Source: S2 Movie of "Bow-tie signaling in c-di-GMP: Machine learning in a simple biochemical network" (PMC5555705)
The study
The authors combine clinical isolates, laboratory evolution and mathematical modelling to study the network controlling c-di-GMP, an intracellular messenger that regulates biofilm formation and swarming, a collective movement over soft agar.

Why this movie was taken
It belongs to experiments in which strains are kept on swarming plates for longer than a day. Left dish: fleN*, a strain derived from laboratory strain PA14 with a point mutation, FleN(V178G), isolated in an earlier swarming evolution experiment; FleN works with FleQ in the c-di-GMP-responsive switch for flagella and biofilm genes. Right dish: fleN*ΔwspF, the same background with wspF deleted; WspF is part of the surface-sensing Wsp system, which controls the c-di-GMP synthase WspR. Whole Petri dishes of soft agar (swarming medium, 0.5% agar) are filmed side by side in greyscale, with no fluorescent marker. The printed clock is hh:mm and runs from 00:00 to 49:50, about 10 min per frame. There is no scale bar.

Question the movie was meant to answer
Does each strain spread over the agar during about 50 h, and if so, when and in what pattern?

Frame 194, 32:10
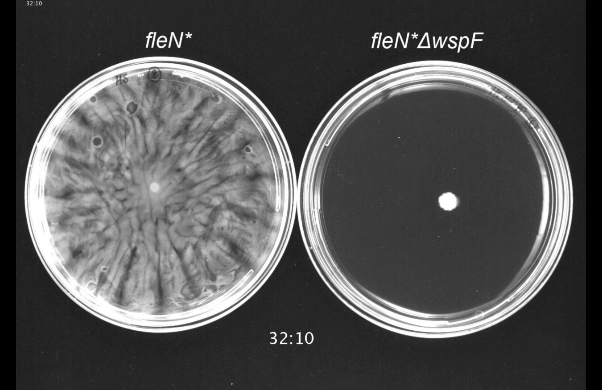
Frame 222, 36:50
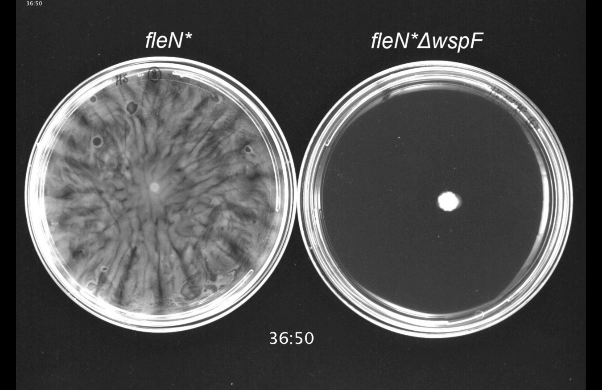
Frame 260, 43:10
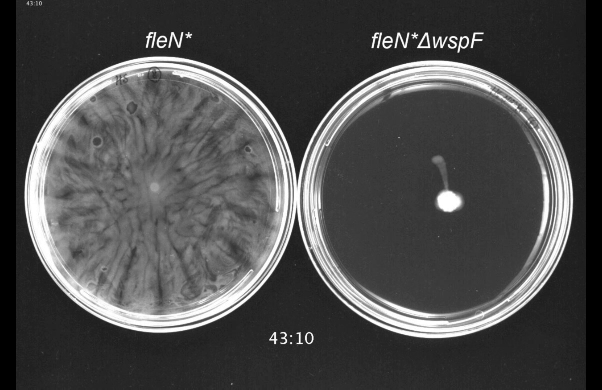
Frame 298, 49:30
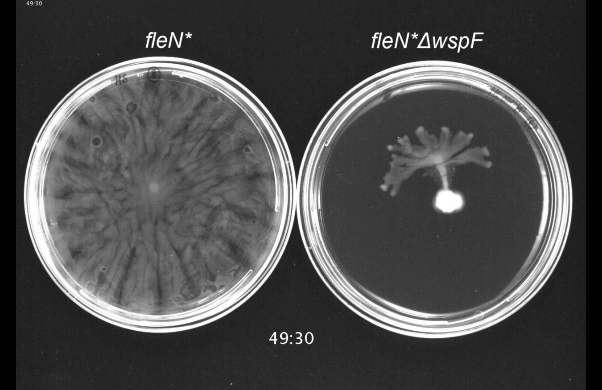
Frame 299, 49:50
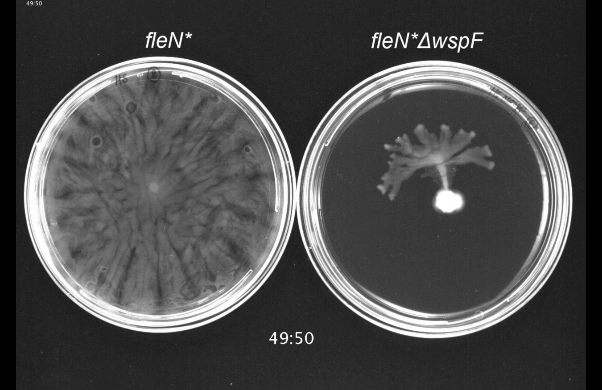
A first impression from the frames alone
The escaping swarm stays a thin, unbranched stalk near the mound, then opens into a fan farther out. Seen: from 38:10 to about 43:10 the outgrowth is one narrow tendril about three colony radii long. Its tip then widens into a cap (43:50–45:20) and splits repeatedly (46:40–48:10), while the stalk behind it only grows thin skirts. Inference: the switch may reflect distance from the mound. After about 40 h the mound may be surrounded by agar depleted of nutrients or loaded with secreted products, which would allow only a narrow stream until the tip meets fresh agar. Alternatively, a small founder lineage may need to reach a threshold density or surfactant level before it can fan out. fleN* did neither: it left its core as a full, smooth halo. The stalk would then read out an invisible zone around a biofilm-locked colony.

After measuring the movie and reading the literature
Escaping swarms stay thin before fanning out
When mobile escapees leave an old, immobile bacterial colony they first run outward as narrow streams, then swell and fan out at some distance from it (8 of 8 streams, on two plates), but whether the distance, the time elapsed or the crowding at the tip sets the change is untested.

The form is real; its cause is untested. The test that would decide it, a purified escapee placed on fresh agar and at set distances from mounds of different age, cannot be run from these movies, and a shuffle test of distance against time did not favour distance.

On the fleN*ΔwspF plate a single narrow tendril leaves the mound at about 38 h, runs some 3.4 mound radii, widening slightly, and then swells and fans. As its head passes 8 px in width, 46.5 px from the mound centre, the tip slows from 7.2 to 2.5 px/h.

The companion movie repeats this. On the fleN*wspF* plate 7 of 7 tendrils leave one mound as thin stalks and swell into heads. They flare over 5.5 h but at 39.3 ± 2.4 px, so the heads lie on a rough circle. That is eight tendrils but only two plates. The parent fleN*, on fresh agar, leaves its spot as a closed ring in 2 of 2 dishes and buds later.

Does distance set the change? Radius varies less (6%) than elapsed time (23%), but the tendrils move at nearly equal speeds. Counted as travel beyond 24 px the variation is 15%, no better than that of tip brightness (16%), and with a stricter width threshold elapsed time varies by only 10%. Brightness at the flare is also alike on the two plates, while radius is not. Build-up of cells or surfactant at the tip therefore remains nearly as likely.

A later event hints at a zone. A dense swarm wraps round the S1 mound but moves towards it slowly: in one sector over 5.3 h its inner edge gains 4.5 px while its outer edge gains 40 px. Scarcity of founders does not explain that. Yet the gap does fill, to 74% of the nearest band by 37:50, so the zone, if there is one, slows swarmers and does not bar them. Self-avoidance by the swarm would do the same. A faint darkening of agar round the mounds proved too ambiguous to use.

The source paper uses these plumes to collect mutants. It pictures a tendril in Fig 6A and plots start times in Fig 6B, but nothing read there discusses shape or distance. The nearest opened result used the same FleN mutation and found thin branches in poor nutrient and wide ones in rich; other work shows swarms avoiding some colonies. What is left as new is the setting: escapees streaming from their own old colony and fanning out at a similar radius.

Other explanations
1. Cell or surfactant threshold in the tip, about 35%, not exclusive. For: heads brighten steadily in 8 of 8 tendrils, and brightness at flare is alike on the two plates (S1 55±9, S2 60) although radius is not. Against: single values run from 39 to 65, backgrounds differ between movies (64 v 58 levels), and it does not by itself explain the slow closing of the moat.
2. Tendril self-avoidance or fluid mechanics, about 20%. For: tendril repulsion and a surfactant layer are described in other work; it could also keep the moat open. Against: no sharp surfactant edge seen at the flare radius, though this lighting may not show one.
3. A shape peculiar to one escape mutation, under 5%. Both plates give the same form from different starting alleles. The paper says wspF* escapees lose an insert and ΔwspF escapees gain other mutations, but the tendrils filmed here are not individually genotyped in the passages read. fleN*, which the escapees are said to resemble, leaves as a closed ring in 2 of 2 dishes; it differs in agar age and also in founder number, so it does not separate the main reading from rival 1.
4. Imaging artefact for the stalk and fan: excluded (<1%).

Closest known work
Nearest, opened in passages: PMC8073002. Same: PA14 and the same FleN(V178G) hyperswarmer; thin branches in poor nutrient, wide or no branches in rich; model branches follow the local nutrient gradient. Differs: nutrient level was set by the medium, not by an old colony. Left as new: streams leaving an old sessile colony on one plate change from thin to fanned, at a similar radius.
Also opened in passages: PMC10540860, review of tendril repulsion, rhamnolipid, PQS and fluid models; PMC10327653, surfactant layer around tendrils; PMC10540625, swarms avoid S. aureus and stressed P. aeruginosa colonies, whereas here the swarm comes out of its own mound. PMC5555705 (source): same events pictured, shape not analysed. PMC6832071 (PQS repels swarms) could not be opened.

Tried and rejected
Shuffle test of radius against elapsed time: did not separate them at any of three thresholds. Radii at 7, 8, 9 px were 38.1, 39.3, 39.5 px.
Visible zone or ring: no sharp ring, only a broad darkening of about 1 level round both mounds before escape. I no longer use it as support. Its half-depth radius goes from 27 to 35 px (S1) and 29 to 37 px (S2) from frame 40 on, but the earliest window gives 34 px in both at very small depth; quadrants disagree (S1 ends at 28-34 px); in S2 it gets shallower after frame 128; the half-depth lies inside the flare radius; and the empty control points have no bright object, so a codec or optical halo is not excluded. A fleN* spot profile at early frames also dips by a few tenths of a level.
A first tracking script failed on missing points and was replaced. The fleN* centres in a check were wrong and unused. No call was left for further tests.

